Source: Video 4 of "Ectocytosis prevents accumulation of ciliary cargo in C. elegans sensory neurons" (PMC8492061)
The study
The authors label membrane proteins in ciliated sensory neurons of living worms and ask whether, where and how these neurons release vesicles, and what becomes of them. Each ciliated ending has a cilium, with a periciliary membrane compartment at its base joining the dendrite, and is associated with sheath and socket glial cells.

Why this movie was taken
It is one of several live recordings of IL2 neurons in the head. IL2 neurons express cytoplasmic mEGFP (green, fills the cell) and TSP-7-wrmScarlet (a tetraspanin membrane protein tested as a vesicle marker). The glia carry no label of their own. Left panel: TSP-7 in black and mEGFP in green on white. Right panel: TSP-7 in magenta and mEGFP in green over a grey transmitted-light-like view. The nose is at left. The worm was immobilised with 10 mM tetramisole; single confocal plane, 0.94 s between frames, about 100 s, clock printed. Scale bar 5 µm. The yellow-orange arrow and green arrowhead are authors' annotations.

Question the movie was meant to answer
Does TSP-7-labelled or mEGFP-labelled material leave the IL2 endings during the recording, and if so from where and in which direction does it move?

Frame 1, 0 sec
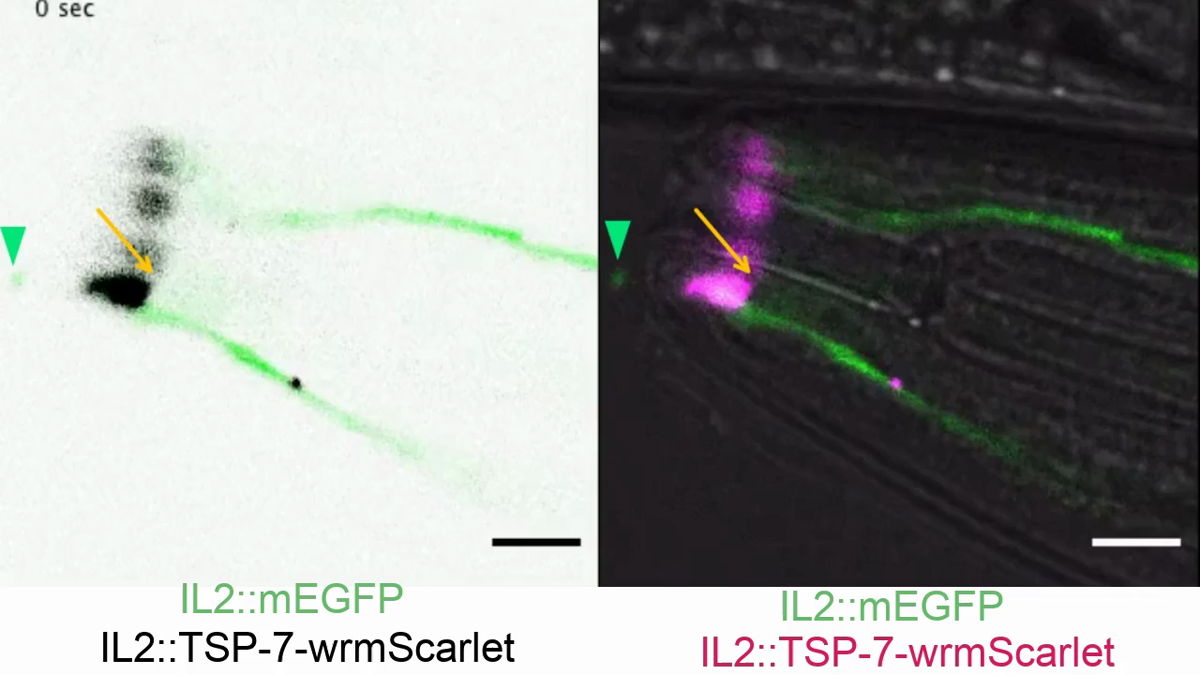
The IL2 neurons are inner labial sensory cells. Each sends a dendrite to the nose, ending in a cilium that normally reaches the outside through a cuticular pore. Sheath and socket glia wrap the ending, so membrane shed at the cilium tip could escape into the environment, whereas membrane shed from the periciliary compartment would meet the glia. The recording can separate these routes by direction, forward past the nose or backward and sideways into surrounding tissue, although the glia themselves are unlabelled.

At the start, the neurons hold TSP-7 strongly concentrated at their endings, while cytoplasmic mEGFP fills the dendrites behind. The in-focus ending has a dense TSP-7 mass that tapers toward the nose, probably periciliary membrane plus cilium, but the signal is too saturated to separate them. The fainter patches beside it are probably other IL2 endings, partly out of focus. One TSP-7 punctum sits on the lower dendrite, possibly a transport carrier, though one frame cannot show movement.

Faint mEGFP haze lies just behind the endings, near the arrow; it could be exported material or out-of-focus dendrite. A weak mEGFP speck also lies ahead of the nose, suggesting neuronal cytoplasm released before recording began. No release event is yet visible.

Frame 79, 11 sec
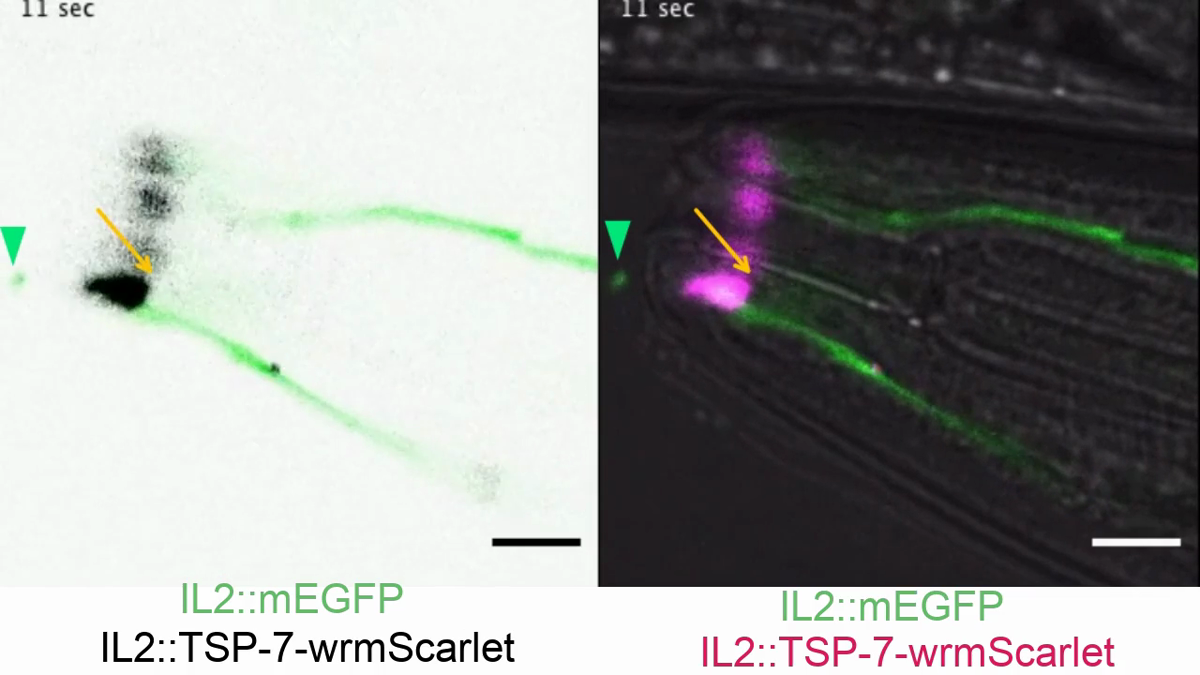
A TSP-7 carrier leaves the region of the IL2 ending and heads backward, away from the nose. The punctum appears just behind the dense ending by 2 s, pauses between 4 and 6 s, then moves on. At 8 s it lies about 1 µm to the side of the mEGFP-filled dendrite, as sharp as before, so it is not simply riding inside that dendrite; by 11 s it is back at the dendrite's edge. The detour crosses a diffuse mEGFP haze roughly a tenth as bright as the dendrite. The haze is absent on the dendrite's other side, so it is more than blur; it could be neuronal cytoplasm held in glia, or a neighbouring IL2 process out of focus. A vesicle shed from the periciliary region into the wrapping glia would fit, but so would an endosome in a thin neuronal process; detachment was not resolved.

The original punctum runs backward along the dendrite, about 12 µm in 6 s, then halts as a faint, defocused patch. That speed, about 2 µm/s in one direction, implies a motor, whichever cell holds it. The mEGFP speck ahead of the nose stays put, with no new forward release seen.

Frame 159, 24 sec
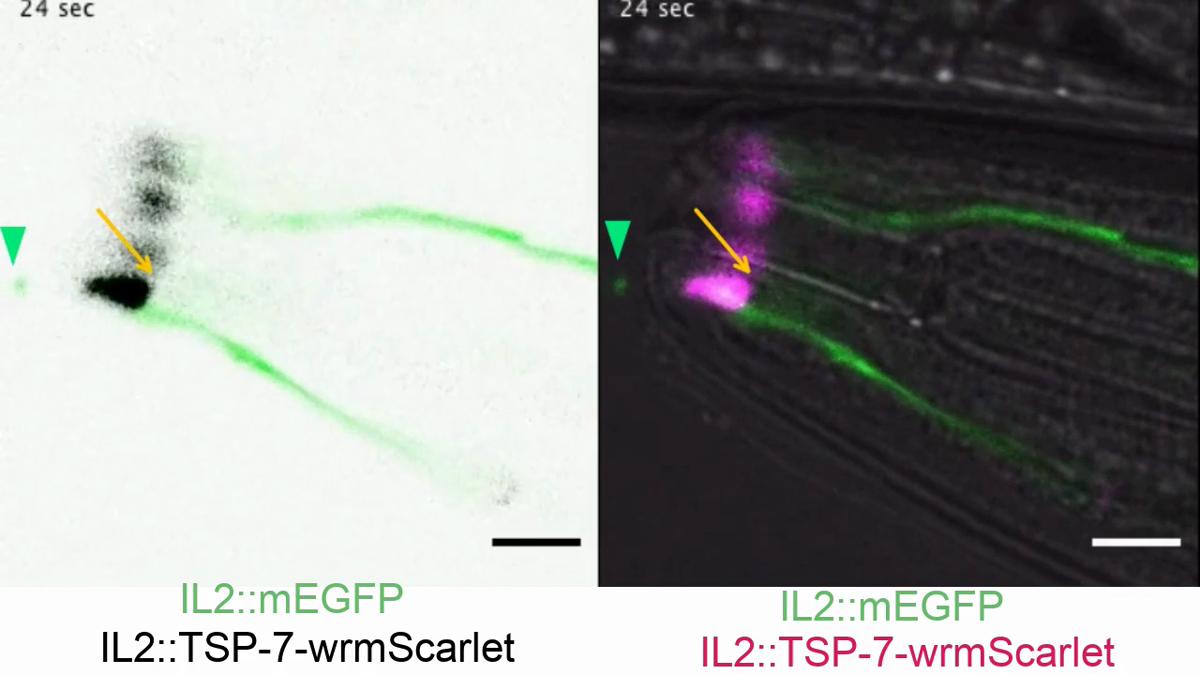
The second TSP-7 carrier is moved rapidly away from the nose, probably by a microtubule motor, and travels to the place where the first one stopped. It covers about 7 µm between 11 and 15 s, close to 2 µm/s, which is too fast and too straight for diffusion. It follows the dendrite's edge throughout, but this doesn't settle which cell holds it: glial processes run with the dendrites, so both a neuronal endosome and a shed vesicle inside glia would take this path.

From 16 s it blurs but stays trackable, and by about 18 s it reaches the first carrier's patch, roughly 23 µm behind the ending, and can no longer be told apart from it. Two carriers ending at one spot suggest a shared stopping point or compartment. The patch doesn't clearly brighten afterwards, so fusion is not shown, and the second may have passed through or left the focal plane.

From 18 to 24 s no new punctum separates from the ending, whose large TSP-7 store looks undiminished. Export from this region thus seems intermittent. The mEGFP speck stays ahead of the nose, with no fresh forward release.

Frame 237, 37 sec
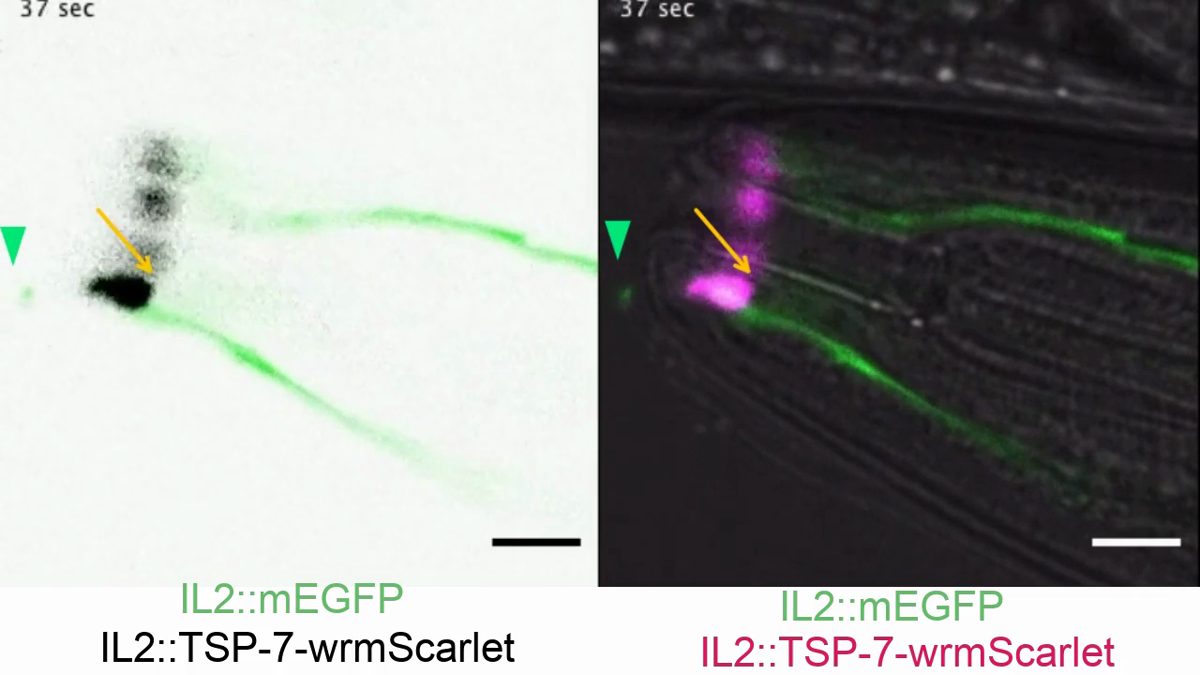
The TSP-7 patch parked far down the lower IL2 dendrite resumes travel away from the nose. It holds its place until about 32 s, then shifts backward by some 2 to 3 µm between 33 and 35 s, blurring as it goes, and is lost. A compartment that waits for many seconds and then leaves abruptly along its earlier heading has probably re-engaged a motor and moved on toward the cell bodies. Bleaching would not displace it, and the endings keep their TSP-7 signal. The departure carries off whatever remained of the first two carriers, but does not show whether the neuron or its glia held it.

The endings show no clear new export. A tiny TSP-7 spot flickers beside the start of the upper dendrite without travelling, too weak to count as release.

The mEGFP speck ahead of the nose shifts and stretches by only a few tenths of a micrometre, partly with a slight head movement. A free vesicle in water would wander micrometres, so this material is probably held by something outside the nose.

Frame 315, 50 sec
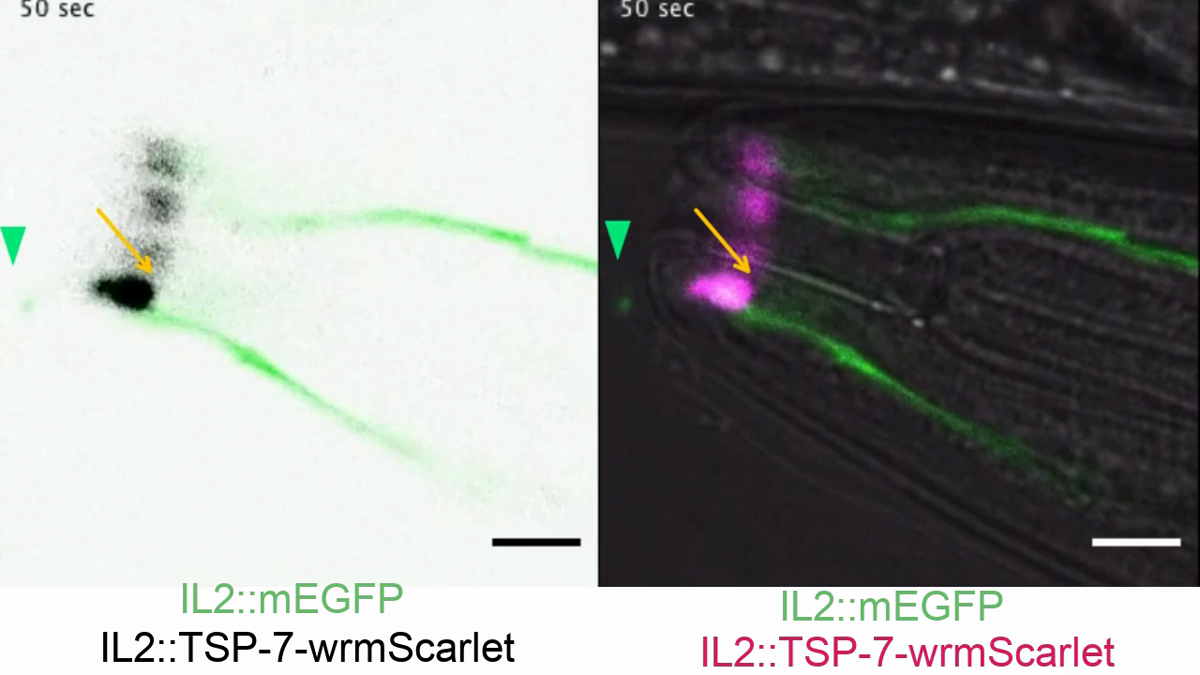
The IL2 endings are in a quiet phase. From 37 to 50 s no TSP-7 punctum separates from them or runs along either dendrite, and the weak spots by the upper dendrite flicker in place. The dense ending keeps its large TSP-7 store, so the two early carriers were probably discrete, intermittent events rather than a steady stream. The pause could reflect slow loading or budding of new carriers, though a single plane would miss any leaving above or below it. Nothing reappears where the earlier carriers stopped.

The mEGFP material ahead of the nose dims and drifts sideways by roughly half a micrometre, while the nearby ending barely moves. It is thus loosely held rather than rigidly fixed. Dimming may mean it is leaving focus or bleaching, since released material cannot be replenished from the neuron as dendritic mEGFP can. No new material joins it, so forward release is still only inferred from what was already there.

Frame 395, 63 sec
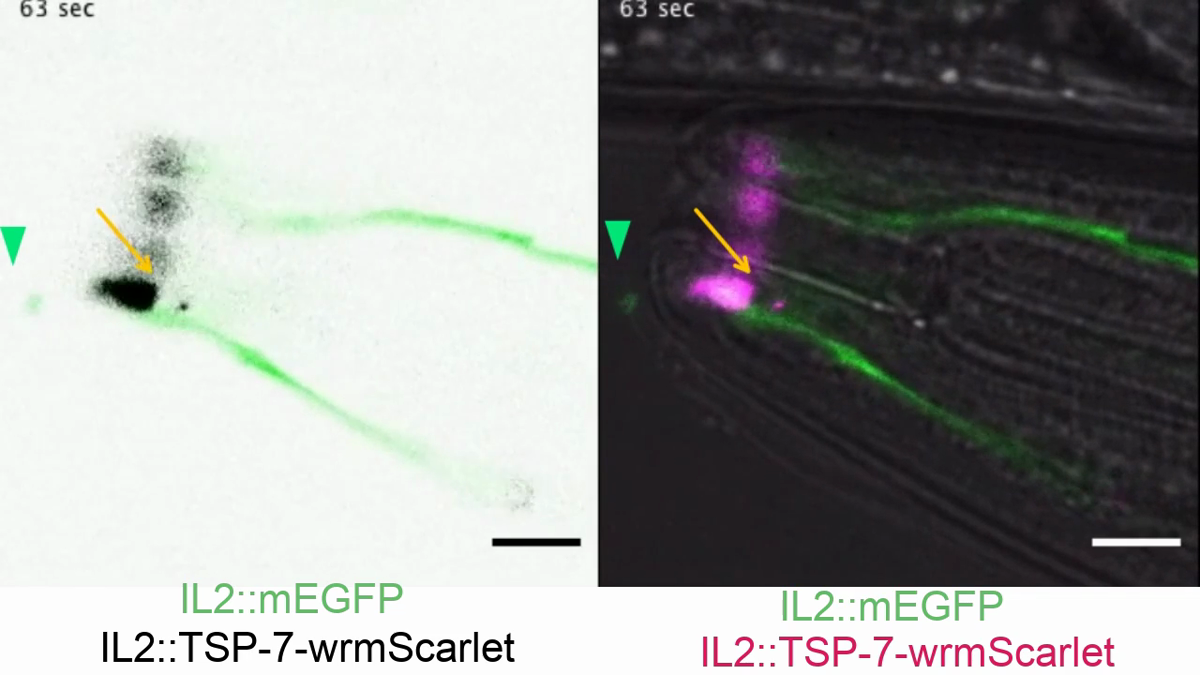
The lower TSP-7 route now carries traffic toward the nose. A punctum enters as a defocused patch at about 52 s, from beyond the place where the earlier carriers stopped, and sharpens as it runs noseward. It pauses on the dendrite from 56 to 58 s, roughly 13 µm behind the ending, then sprints about 11 µm in 3 s and stops just behind the dense ending at 61 s. Nearly 4 µm/s with a pause between runs implies a motor engaging and disengaging. Worm dendrites characteristically contain minus-end-out microtubules (PMC9714909), so dynein would drive this run if it is inside the neuron. Backward movement therefore cannot by itself be read as export, since the same route works both ways.

On the last stretch the punctum lies over 1 µm beside the mEGFP-filled dendrite, much where the earlier outgoing carrier lay, so both probably follow one fixed track. That track could be in the glia or in an unfocused part of a neuron.

A second, defocused TSP-7 patch comes noseward at 61 s but halts by 62 s at the old stopping place. The mEGFP material ahead of the nose persists without further fading, making focus likelier than bleaching for its earlier dimming.

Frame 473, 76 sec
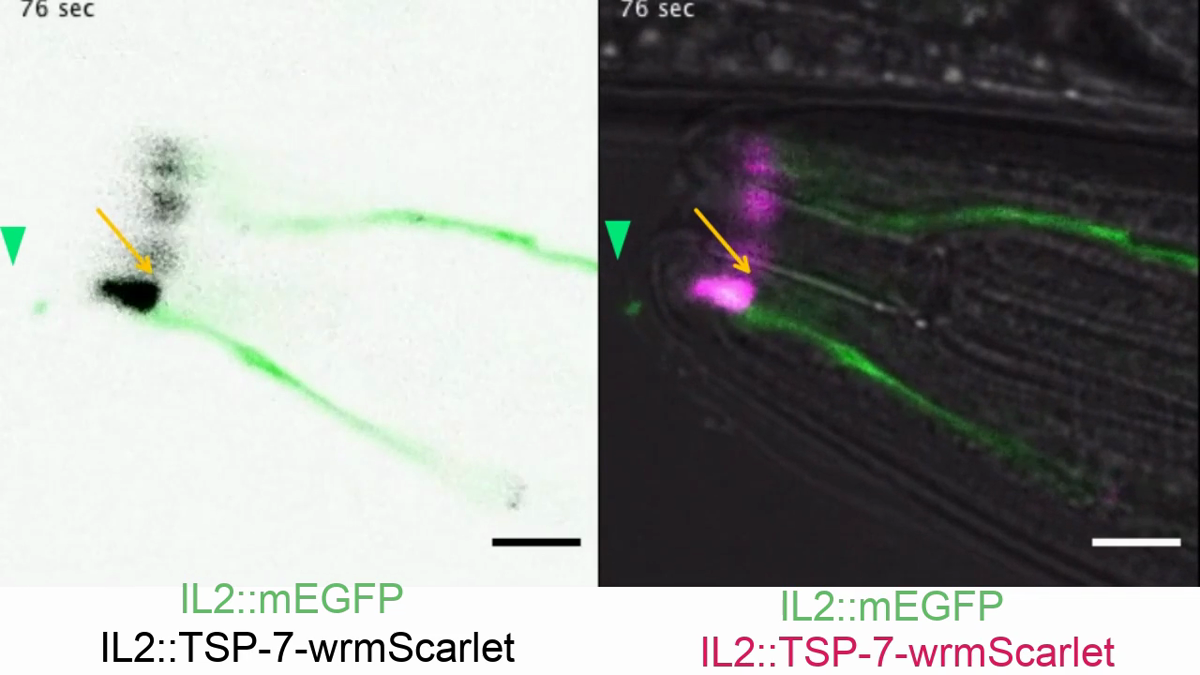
The TSP-7 carrier that ran noseward now completes its trip to the IL2 ending. It creeps about 1 µm closer, reaches the edge of the dense periciliary mass by 66 s, and is indistinguishable from it by 67 s. This approach is much slower than its run along the dendrite, as expected for a carrier docking or leaving its track. Fusion with periciliary membrane would deliver new TSP-7, but a glial endosome parked against the ending, or lost in its saturated signal, would look the same.

The upper dendrite carries noseward traffic too. A TSP-7 spot comes into focus far down it at 68 s, waits until 72 s, slips about 1.5 µm backward, then reverses at 74 s and covers nearly 10 µm noseward by 76 s. This reversal and speed, about 4 µm/s, imply opposing motors on one carrier. It stays on the mEGFP-filled dendrite, so here neuronal transport toward the ending is the simplest reading.

The defocused TSP-7 patch far down the lower dendrite stays at its stopping place. The mEGFP speck ahead of the nose looks sharper but shifts by less than half a micrometre, supporting a focus effect. No new material leaves forward.

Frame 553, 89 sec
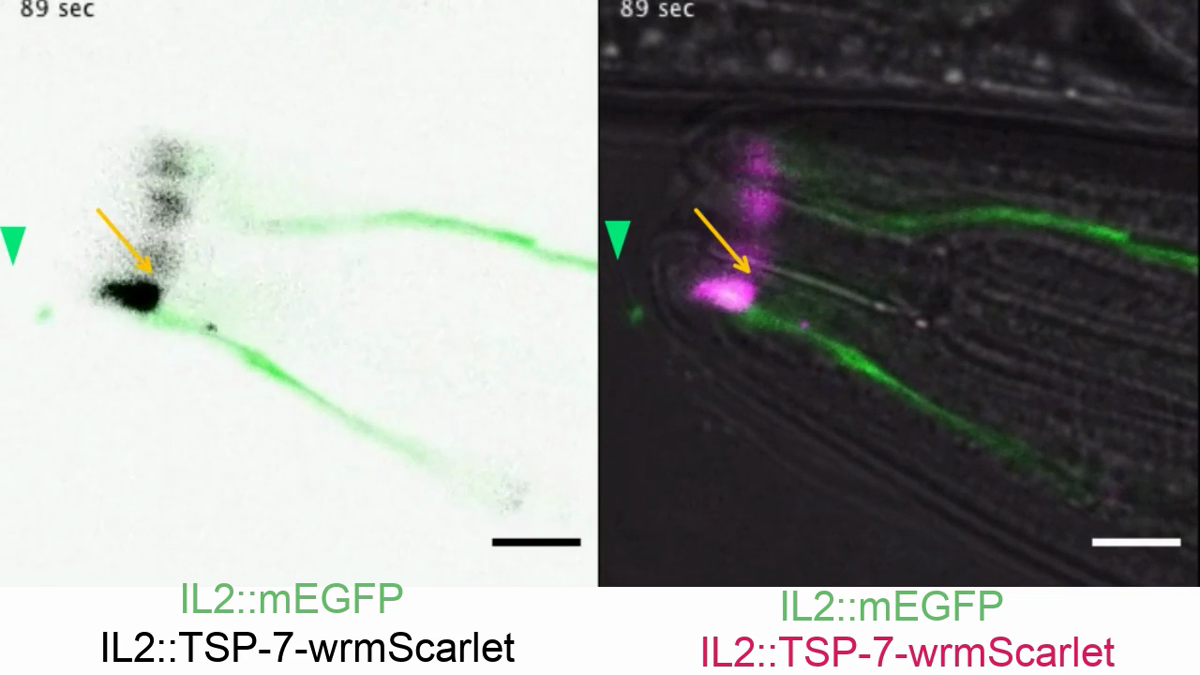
TSP-7 carriers leave the periciliary side of the lower IL2 ending again. A faint one is already about 4 µm behind the ending at 79 s, about 1.5 µm to the side of the mEGFP-filled dendrite. After a short gap, what is probably the same spot runs along the dendrite from 82 to 84 s, about 10 µm in all at near 2 µm/s. It takes the same side track as the earlier carriers, so this path is a repeated route.

A brighter one follows. At 85 s the rear edge of the dense mass bulges slightly, and by 86 s a compact punctum stands about 2 µm behind it. It moves roughly 2 µm out by 87 s, slips back the same distance by 88 s, and is moving out again at 89 s. Such back-and-forth suggests opposing motors rather than a vesicle simply set free. It carries no distinct mEGFP. It leaves near where the incoming carrier merged about 20 s earlier, so it could be new membrane or that carrier returning; scission is unresolved.

On the upper dendrite, the noseward spot continues about 8 µm and is lost near the front by 79 s. From 84 s a faint spot there creeps slowly backward. The mEGFP speck ahead of the nose barely shifts, and nothing new leaves forward.

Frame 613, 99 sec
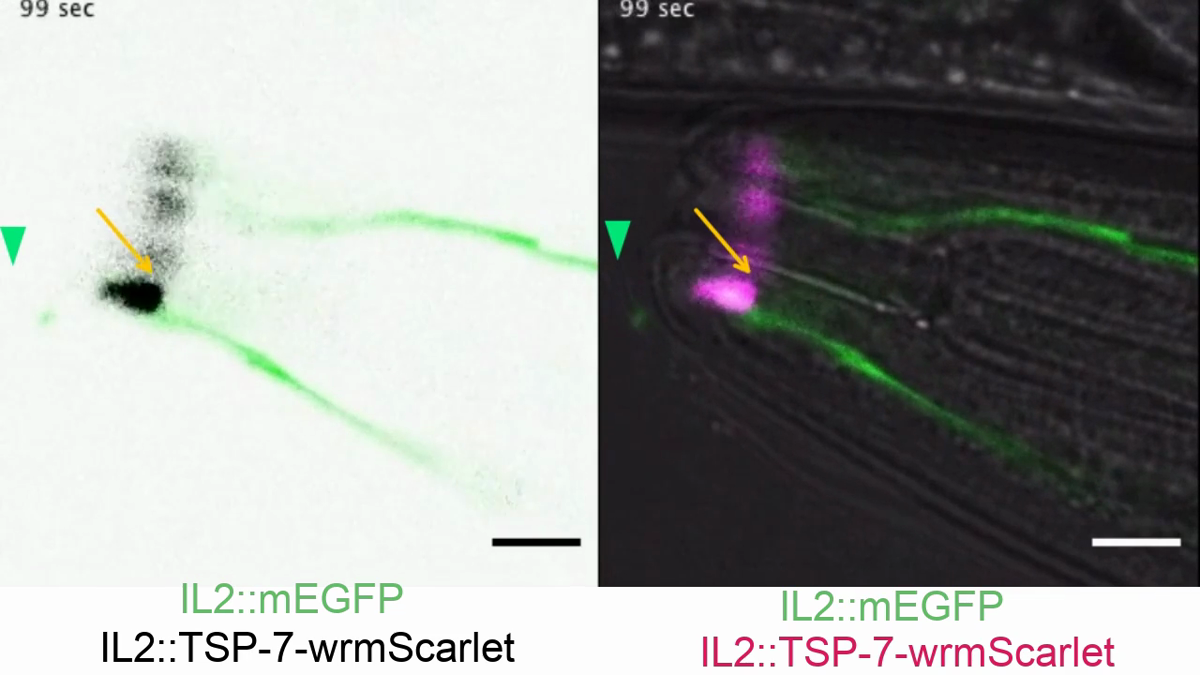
The brighter TSP-7 carrier now makes a full run away from the IL2 ending, repeating the earlier outgoing trips. It covers about 16 µm from 89 to 97 s, averaging 2 µm/s, which implies a motor. It blurs where the dendrite leaves focus but is still followed to 99 s, when it nears the place where earlier carriers stopped. The patch that had waited there since about 62 s left abruptly backward at 90 to 91 s, so the site is emptied and then approached by a new carrier, as a waystation would be.

At 91 s the punctum is sharp yet lies over 1 µm to the side of the mEGFP-filled dendrite, on the side toward the head's midline, then rejoins its edge by 93 s. Incoming and outgoing carriers share this detour, so it is a standing track. No distinct mEGFP process runs there, only the faint diffuse mEGFP, which favours the wrapping glia over that dendrite. A thin neuronal branch remains possible, since lateral IL2 endings can send branches into the sheath cell (PMC3965213), and scission is unseen.

On the upper dendrite, a faint TSP-7 spot creeps about 1.5 µm away from the nose between 94 and 97 s. The forward mEGFP material shifts only slightly, so the recording ends without a new environmental release.

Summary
IL2 neurons store TSP-7 in their endings, in membrane that probably includes the periciliary compartment and cilium, while mEGFP fills the dendrites. Glia wrap these endings, so shed membrane could exit forward or be taken up behind.

TSP-7 carriers moved both ways along the lower dendrite's path. One, already on the dendrite at 0 s, ran backward. A second appeared behind the ending by 2 s and reached the first one's stopping place by about 18 s. That patch left backward at 33 to 35 s. After a quiet period, a third ran noseward from 52 to 61 s, with a pause, and merged with the ending's signal by 67 s. A faint carrier ran backward at 79 to 84 s. A brighter one emerged at 86 s, wavered, then ran backward to 99 s. One carrier also ran noseward on the upper dendrite, from 74 to 79 s. Speeds of 2 to 4 µm/s imply motors. The dense TSP-7 store never visibly emptied, although its saturated display would hide small losses.

One mEGFP speck lay ahead of the nose throughout. From 0 to 99 s it drifted nearly 3 µm, about 2 µm relative to the ending.

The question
Partly. TSP-7 material clearly leaves the region of the ending backward (2 to 18 s, 79 to 84 s and 86 to 99 s). Whether it leaves the neuron is unproven. Sharp puncta over 1 µm beside the mEGFP-filled dendrite at 8, 79 and 91 s favour glial uptake, probably from the periciliary side; vesicles shed at the cilium base are known inside inner labial organs (PMC7043889). But scission was not resolved, glia are unlabelled, and a carrier also came noseward on the same side track (61 s).

The mEGFP speck outside the nose (0 to 99 s) suggests earlier forward release, but none was seen, so its source is inferred. In companion recordings of IL2 neurons, material does bud forward from the cilium tip, with or without TSP-7, but can take over 100 s to detach, so this recording may be too short. The faint mEGFP haze behind the ending, which the side track crosses, could be exported cytoplasm in glia or an out-of-focus neuronal process.

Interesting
First, carriers use one side track in both directions, and one leaves about 20 s after another merges. This could mean endosomes shuttling in glia, or neuronal recycling. In a companion recording with labelled amphid glia, the vesicles I could follow crept at about 0.1 µm/s or less, far slower than here, which counts against assuming the same process. I am confident of the movement, not of the cell. Labelling glial membrane and early endosomes in another colour, with fast volume imaging, would decide.

Second, TSP-7 patches wait at nearly the same place, roughly 23 µm behind the ending, from 6 to 33 s and from 62 to 90 s; both then leave abruptly backward, and another carrier nears the site at 99 s. This could be a sorting or pausing site, but the dendrite leaves focus there, so my confidence is moderate. Volume imaging with endosome and microtubule markers would test it.

Third, the external mEGFP speck drifts slowly and carries no evident TSP-7. A freely diffusing small vesicle should wander farther, so it may be tethered or in viscous material; TSP-7-poor vesicles may form a separate class. My confidence is moderate for restraint and low for a separate class. Tracking with inert beads and a second membrane marker would test both.

